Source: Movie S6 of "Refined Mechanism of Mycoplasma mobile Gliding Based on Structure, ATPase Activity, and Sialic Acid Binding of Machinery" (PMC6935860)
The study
The authors examine the gliding machinery of the fish pathogen Mycoplasma mobile, a bacterium that glides on surfaces carrying sialylated oligosaccharides, using electron cryotomography, ATPase assays and tests on isolated cell fragments.

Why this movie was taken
It belongs to the preparation of fragments from the head end of the cell, where the machinery sits. Cells (gli521 P476R mutant, which binds sialylated oligosaccharides more tightly than wild type) were elongated in 0.1% Tween 60, sonicated, and the fragments recovered from a sucrose gradient. They were placed on glass coated with sialylated oligosaccharides and given ATP (2 mM according to the matching figure). Single-panel phase-contrast microscopy, no fluorescent marker; objects appear dark on grey. The field is 64 µm wide (about 0.1 µm per pixel). There is no printed clock or scale bar; the frame interval is not stated.

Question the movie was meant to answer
How do the isolated fragments behave on the coated glass in the presence of ATP?

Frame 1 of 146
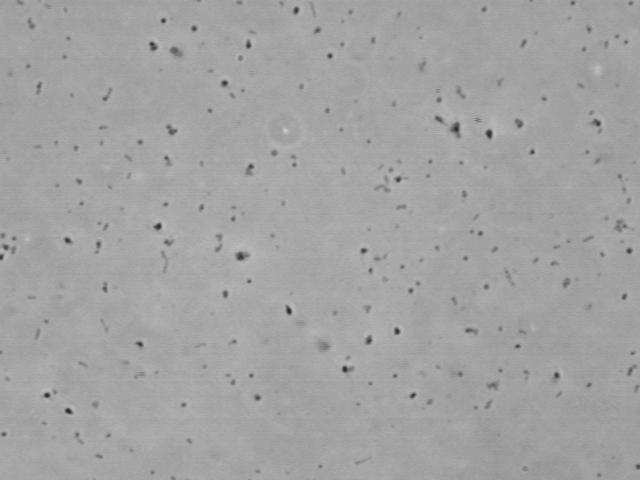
*Mycoplasma mobile* glides with a machinery assembled around the head end of its flask-shaped cell. From other work, Gli349 "legs" on the surface catch sialylated oligosaccharides, while Gli521 passes on force generated by internal chains of ATPase particles related to F1-ATPase. Repeated binding, pulling and release carry an intact cell head-first at a few micrometres per second. Here sonication has broken elongated cells, and the fraction enriched in head-side fragments sits on sialylated glass with ATP. The test is whether a piece of cell without its full body keeps a working motor, legs and the coupling between them. ATP must reach the internal motor, so moving fragments would probably need leaky membranes. The P476R mutation in Gli521 tightens binding, which should help small pieces stay attached but might slow release.

The preparation is mixed: most fragments are compact bodies about half a micrometre across, alongside rods of 1–2 µm that may keep part of the drawn-out membrane, and darker bodies that are probably clumps or less broken cells. Most lie sharply in one plane, consistent with attachment to the glass. A few are blurred and split into scan-line stripes, suggesting that they are drifting in the fluid. One frame cannot show gliding, or which end is the head.

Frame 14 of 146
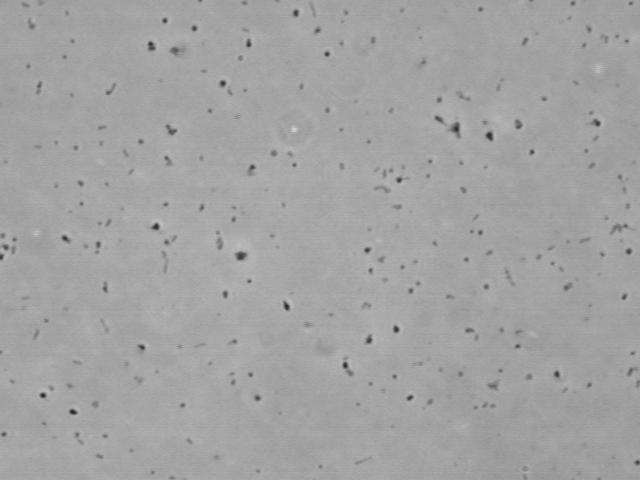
Many fragments now appear to be gliding, so their machinery probably still turns ATP hydrolysis into traction through the legs. The dark body below the centre of the field advances about 0.4 µm in small steps of consistent direction. Near the lower left, two dark bodies go opposite ways while many neighbours keep their places, which argues against stage drift or bulk flow.

The movers are not only large, dark bodies. Roughly a third of the pale pieces also travel, typically about half a micrometre, against about a third of a micrometre for the dark ones that move. Each goes gradually along its own course, and rod-shaped pieces slide along their own long axis, as expected if the legs pull from one end. Brownian wobble on a loose tether remains possible for the shortest displacements.

Most pieces stay put. They may lack a working motor, have sealed membranes that exclude ATP, or be held by the tight-binding mutant. The darkest movers may be incompletely broken cells with their own ATP. Without a frame interval, speed cannot be calculated.

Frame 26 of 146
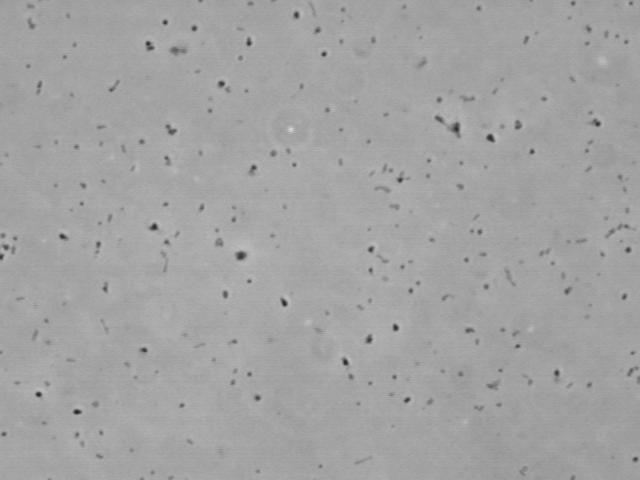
The gliding machinery in many pieces keeps pulling along the courses already taken, which is stronger evidence for motor-driven movement. The dark body below the centre moves on by about another 0.4 µm, and the two near the lower left continue in opposite directions by similar amounts. Because these directions persist, loose Brownian wobble becomes a poor explanation, and the opposite courses still exclude bulk flow.

Pale rods do the same, and go a little farther: about half a micrometre each, nearly 1 µm since the start. A small piece with one end full of legs would track like this. The small, even increments fit many legs sharing the load, so that one releasing leg does not stall or free the whole body. Individual leg strokes are not resolved.

Many compact fragments and some large bodies stay fixed, so binding alone does not produce travel. Most changes of angle belong to rods following curved paths, some of them tight, with little sign of rods turning on a fixed point. How many movers are open head fragments is still unknown.

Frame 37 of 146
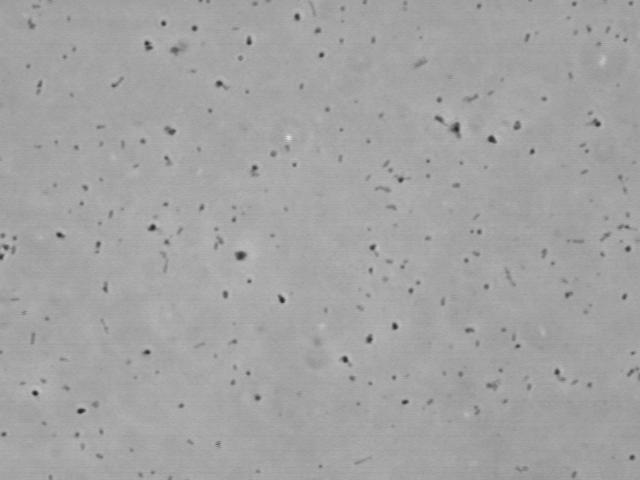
The machinery in the movers keeps working at nearly the same pace. The dark body below the centre gains about another 0.4 µm, and the lower-left pair separate further by similar amounts each. Such steadiness suggests a continuous supply of ATP and enough attached legs to smooth out single release events. The first body advances along its long axis, tapered end foremost, which would fit the intact cell's head-first polarity.

Paler fragments keep pace, about a third of them shifting by roughly half a micrometre beside neighbours that stay put. They hold the courses of earlier frames, so tethered wobble is now unlikely for most, and movement is not limited to the large, possibly unbroken cells.

Gliding also brings pieces into contact. On the right, two short pale rods that came from opposite sides meet, overlap and slide along each other until the pair stands nearly upright, so this is travel past a neighbour and probably not pivoting on a few legs. The large dark body left of centre remains fixed.

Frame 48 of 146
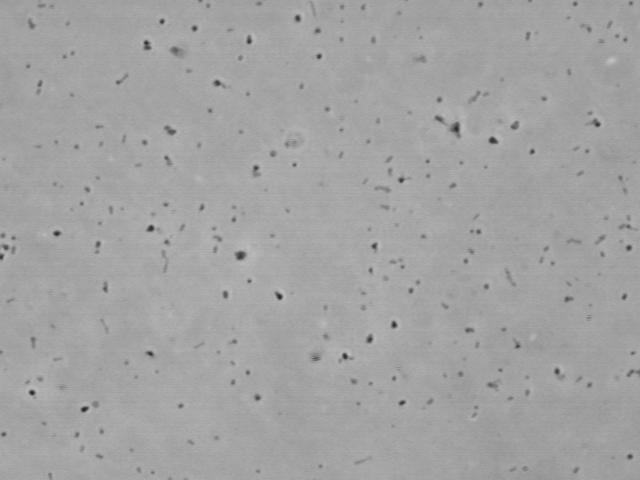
The machinery moves small pieces at a steady pace, not only the large dark bodies. Near the centre of the field, a pale rod far fainter than an unbroken cell slides gradually along its own long axis by about 0.6 µm, while neighbouring bodies keep their places. Many others have held such axial courses from the start, which fits legs pulling in one direction far better than tethered wobble. Such pieces would probably depend on ATP from the medium, although phase contrast cannot confirm that they are open membrane fragments.

The tapered body below the centre gains roughly another 0.4 µm, again narrow end foremost, supporting head-first polarity, and the lower-left pair still part. Another dark mover, nearer the lower centre, carries a thin pale tail behind its dark end, so the thin end does not lead in every piece.

Many compact pieces, and the large body left of centre, still hold fast. Beside the tailed mover, a blurred body darkens without settling sharply, probably free material sinking toward the glass.

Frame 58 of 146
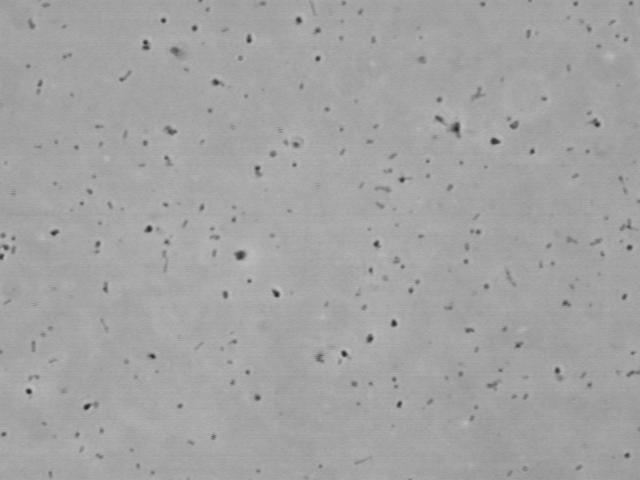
Motor-driven gliding is general in this preparation, and pale fragments travel somewhat farther than the dark bodies. A short, faint rod left of centre slides roughly 0.4 µm along its own axis, and others right of centre shift by about half a micrometre, each on its own course. Many of these pieces have now covered about 2 µm on smooth paths, so neither tethered wobble nor a supply of incompletely broken cells explains them. In earlier work, permeabilised ghosts of this species glide when given ATP (PMC6068192), so pieces open to the medium could do the same here.

The tapered body below the centre gains another 0.35–0.4 µm, narrow end first, and the lower-left pair keep separating at a similar pace. Neither supply of ATP nor leg turnover appears to be failing yet.

Many neighbours remain fixed, including the large body left of centre, so attachment and propulsion still separate. Above it, a blurred, ring-like body sharpens and darkens, then partly blurs again, suggesting that it is bobbing near the glass without firm leg attachment.

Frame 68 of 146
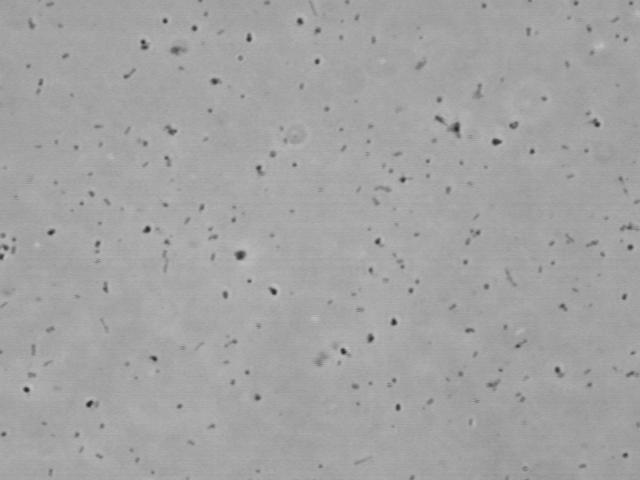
The machinery keeps pulling in faint fragments as well as dark bodies. A short pale rod left of centre creeps about another 0.4 µm along its own axis, in small same-direction increments. Sustained axial travel makes tethered wobble less likely for this piece and strengthens the case for a working motor in small fragments, although an open membrane still cannot be confirmed. The tapered body below the centre gains about 0.35 µm, and the lower-left pair keep separating, so there is still no sign of ATP running out.

Leg attachment still seems to decide which pieces remain at the glass. The ring-like body above the large fixed body loses contrast and spreads into a wide, pale ring as it leaves the focal plane, so it was probably never firmly bound. Near the upper edge, right of centre, a blurred body sharpens into a rod, perhaps settling onto the sugar coating. Several thin, drawn-out rods remain fixed, perhaps because they lack a working motor or are bound too tightly to slide.

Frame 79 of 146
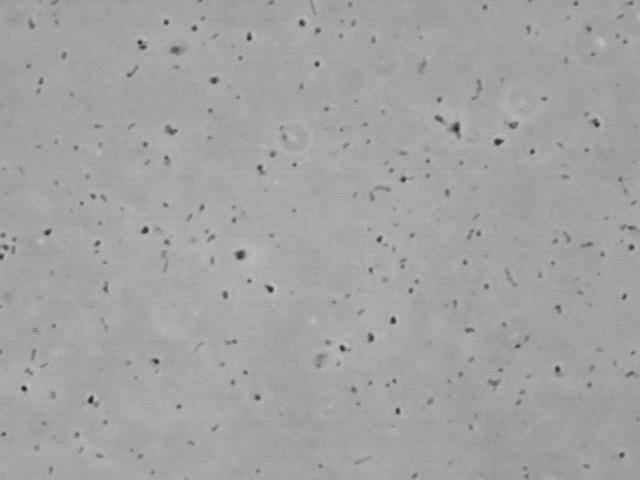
The machinery keeps working in both size classes. A small upright rod beside the large fixed body slides about 0.4 µm along its own length in gradual, same-direction increments, while the fixed body holds still. Another pale rod, nearer the upper left, shifts about 0.5 µm along its axis. The tapered body below the centre advances about 0.4 µm, narrow end first, so its legs still bind, pull and release without obvious slowing.

The right-hand member of the lower-left pair shows that gliding need not be straight. It passes close to a paler, fixed fragment while its heading swings toward the top of the field. Its pace stays at about 0.4 µm, and the bend began before it reached the fragment, so it is probably steering on its own legs and not swinging on a tether. Its partner keeps a nearly straight line.

Near the centre, a pale rod glides round a bend until it lies against the end of a fixed, curved rod. The ring-like body widens further and remains unattached.

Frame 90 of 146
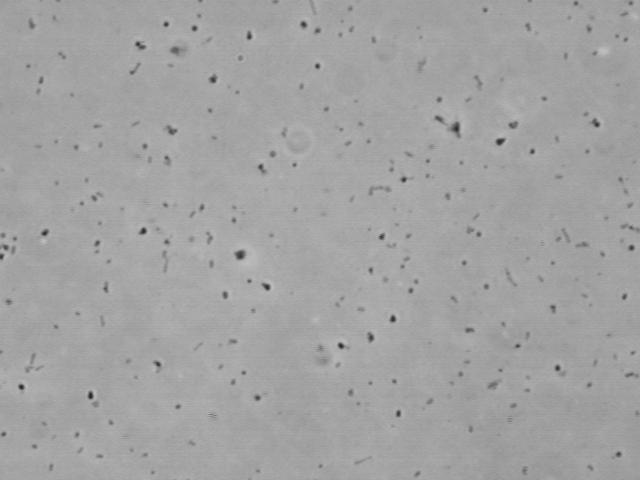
The machinery keeps up traction, and gliding pieces now pass one another or meet. The lower-left body that skirted a paler fragment moves about 0.45 µm beyond it along its curve, opening a gap while the fragment stays put. The pale piece was therefore a bystander, and the dark body travels alone.

The tapered body below the centre gains another 0.4 µm or so, narrow end first, so its leg cycle has not visibly slowed. Farther right, a compact body shifts about 0.5 µm while others nearby hold still.

Below the centre, two pale fragments approach until nearly touching. Both have been following smooth courses of their own for many frames, so two separate motors bring them together, which bulk flow could not do. The rod gliding beside the curved rod now lies against its end; whether they stick is unclear. Below the large fixed body, a faint piece appears and stays near one spot, possibly having settled on the sialylated coating, though nothing yet shows a firm hold.

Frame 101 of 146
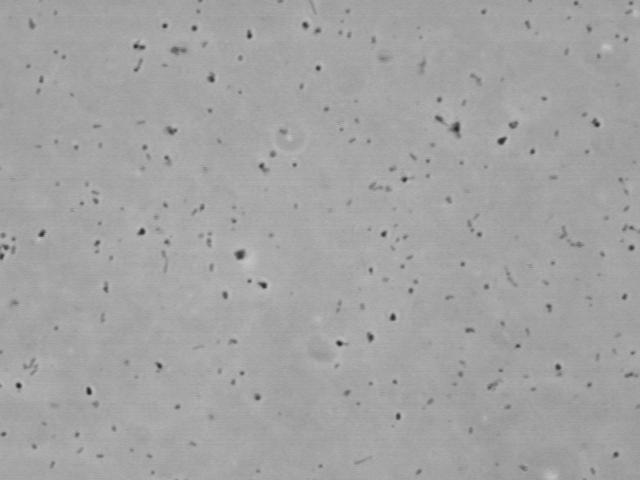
The head machinery still pulls steadily: the tapered body beside the large fixed body moves about 0.4 µm further, narrow end first. At the lower left, the mover that left the pale fragment gains a similar distance, but it is turning, and now begins to head back toward the side it came from. Pace holds while direction changes, so ATP and leg turnover are still not limiting, and steering does not seem to cost speed.

Thermal motion gives a useful contrast. A thin rod below the large body swings toward horizontal and partly back around nearly the same spot, as expected for a piece held by few legs. Toward the right, a rod glides up to another until they lie end to end.

Binding can also fail. The faint piece below the large body blurs into scan-line stripes, shifts and disappears, so its hold was weak or absent. Beside the tailed dark mover, the blurred double body fades into a pale disc as it leaves focus. Tighter binding by P476R therefore does not secure every piece, perhaps because some carry few or no legs.

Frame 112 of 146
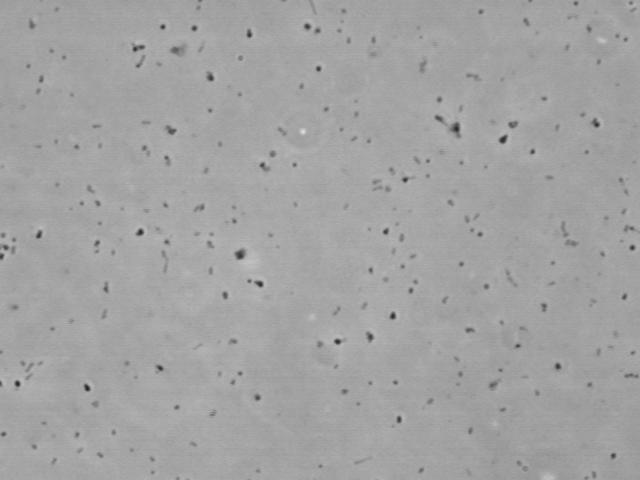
The motor keeps pulling at its earlier pace. The tapered body beside the large fixed body gains about another 0.4 µm, narrow end first, and closes on a small compact fragment that stays put. The lower-left mover advances a similar distance along its curve, further from the stationary pale fragment, and a compact body toward the right also shifts about 0.5 µm. Leg turnover and ATP supply therefore still show no decline.

Pale pieces move too: near the upper left, a faint rod shifts about 0.5 µm roughly along its length, on a course it has long held. Right of centre, two short rods meet, overlap into one upright shape and begin to pass, so what looks like one rod turning is two gliders crossing.

Contact does not hold the gliders. Near the centre, the pale rod that had reached the end of the curved rod slides on and now lies roughly parallel to it, while the curved rod stays in place. Beside the pale disc, a faint body comes into focus late, perhaps settling; its attachment is unproven. The ring-like body, now bright-centred and still drifting, remains unbound.

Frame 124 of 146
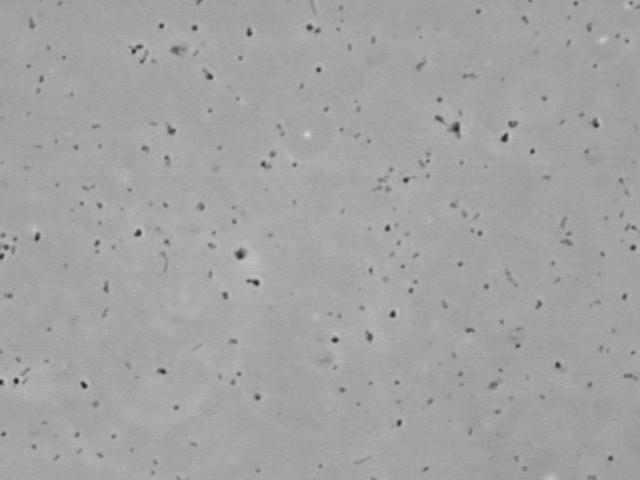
The legs keep cycling, and gliding brings one mover into contact with a neighbour. The tapered body beside the large fixed body gains about another 0.4 µm and, around frame 118, its narrow end closes the gap to the small compact fragment, which barely moves. That fragment may be firmly bound, but this interval cannot show whether the mover will push it, stick or stall. At the lower left, the curving mover advances about 0.4 µm and has now turned back toward its former partner's side; both travel in broadly the same direction, each at its own pace. Nothing suggests ATP running out.

Near the left edge, a blurred body shifts by more than a micrometre, breaks into scan-line stripes and then sharpens, so it probably approached the glass by diffusion rather than gliding. Above it, two pale pieces that have glided into contact move on past each other, forming a wide V as they part. Here the steady paths mark legs at work, and the jumpy one marks their absence. The bright-centred ring-like body still drifts unbound.

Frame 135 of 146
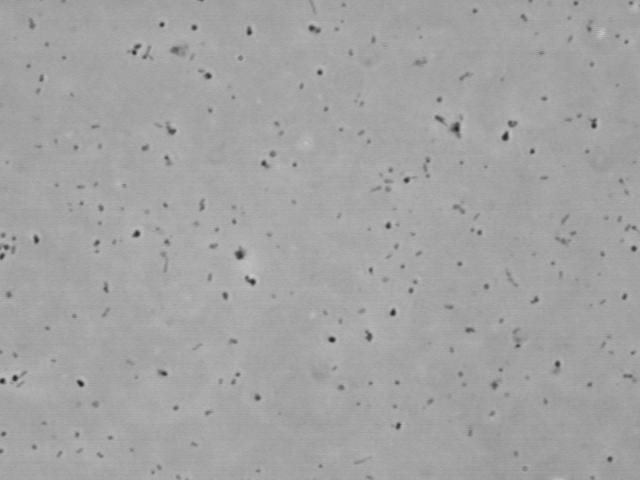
The mover's legs pull hard enough to displace another fragment. After touching the small compact piece, the tapered body beside the large fixed body still gains about 0.4 µm, and the piece is pushed roughly 0.4 µm, ahead and then to one side of the narrow end. The compact fragment was therefore not firmly anchored, and contact has not stalled the motor. Pushing or light sticking would both explain this.

The lower-left mover keeps curving for another 0.4 µm. The dark body beside the drifting pale disc moves by about 0.3 µm, and a compact body farther right shifts about half a micrometre, so leg turnover shows no decline.

Paler pieces glide over or past obstacles. Above the large fixed body, a pale rod that had slid onto a fixed fragment, merging with it into one rounded shape, now emerges on the far side, so the pair looks like an upright, two-part form. The two pieces near the left edge that formed a V now have a clear gap. The bright-centred body fades while shifting, still unbound.

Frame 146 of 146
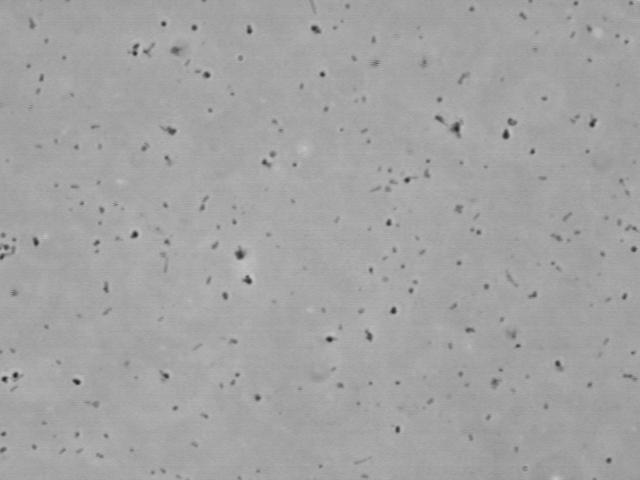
The machinery is still working in the last frame. At the lower left, both dark bodies gain about 0.3–0.4 µm, now in broadly similar directions, because the right-hand one has curved through almost a U-turn while the other went its own way. A compact body above the centre moves about 0.3 µm. Beside the large fixed body, the tapered mover's narrow end now projects beyond the small piece it had pushed, leaving that piece against its flank, so the mover seems to be sliding past it, perhaps with some sticking.

Weak binding also persists. Near the left edge, the body that had sharpened blurs again and breaks into scan-line stripes, so it never settled firmly.

Overall, about a third of the pieces, most of them pale, glide steadily with ATP present, while many stay fixed and a few wobble or drift off. That supports a motor and legs that still work without the full cell body. Without an ATP-free comparison, this movie alone cannot prove dependence on added ATP, or that each mover is an open fragment.

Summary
*M. mobile* glides when legs at the head end bind sialylated oligosaccharides, pull and let go. From other work, internal ATP-hydrolysing particles supply the force, passed to the legs by the crank protein Gli521 (PMC8406192). Here sonicated pieces of a tight-binding mutant lie on sialylated glass with ATP. From the first interval to frame 146, roughly a third of the pieces glide along smooth, individual paths, and the pace does not fall. Most are pale rods far fainter than the darkest bodies; many cover 4–7 µm, moving along their own long axis. The tapered dark body below the centre covers about 5 µm, narrow end first. It reaches a small fragment around frame 118, pushes it aside and slides past it by frame 146.

Just over half of the pieces that can be followed throughout stay in place, and unbound bodies drift out of focus. Many apparent rotations are gliders on curved paths or two gliders crossing; true swinging on one spot is uncommon. The right-hand member of the lower-left pair curves through almost a U-turn.

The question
Largely answered: with ATP present, many isolated pieces glide on the sialylated glass, while neighbours remain bound without travelling. Frames 1, 37, 79, 112 and 146 show this best: dark movers advance about 2–5 µm, and pale ones often more, beside fixed bodies, excluding drift and bulk flow. The pale movers make it unlikely that gliding is confined to unbroken cells. The darkest movers have about the contrast of intact cells in a companion recording of the same mutant, so those may be incompletely broken, although the two recordings may differ in display. The movie does not show that added ATP is required, because there is no ATP-free comparison, nor that the membranes are open. Speed in µm per second cannot be given without a frame interval.

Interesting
1. Pale movers outpace dark ones: about 0.45 µm against 0.3 µm over each eleven frames or so, throughout (frames 1–146). Open pieces may see all the added ATP, whereas sealed cells run on their own, perhaps depleted, supply; leg number could differ too. Sure of the difference, unsure of its cause. Test: titrate ATP, then count legs on the same pieces by electron microscopy.

2. Paths curve, but not all the same way. More dark movers turn counterclockwise as displayed than clockwise (12 against 4), while pale ones are mixed. Intact cells of the same mutant, in the companion recording, turn mostly clockwise. Breaking the head may leave an irregular set of legs that pulls off-axis. Sure that turning is mixed, unsure of true handedness, since either image may be mirrored. Test: track intact cells and fragments in one calibrated orientation.

3. Gliders survive collisions: a pale rod slides over a fixed fragment and out the other side (frames 101–146), others pass in contact, and the tapered body shoves a piece aside. Many legs sharing the load would allow this. Sure of the passing, unsure whether the pieces overlap in height or touch.

4. Several thin, drawn-out rods and many compact pieces stay fixed throughout (frames 1–146). They may lack motors, or have legs bound without cycling. Sure they are fixed; the cause is a guess. Test: label Gli349 and Gli521, then add free sialyllactose to see whether they detach.

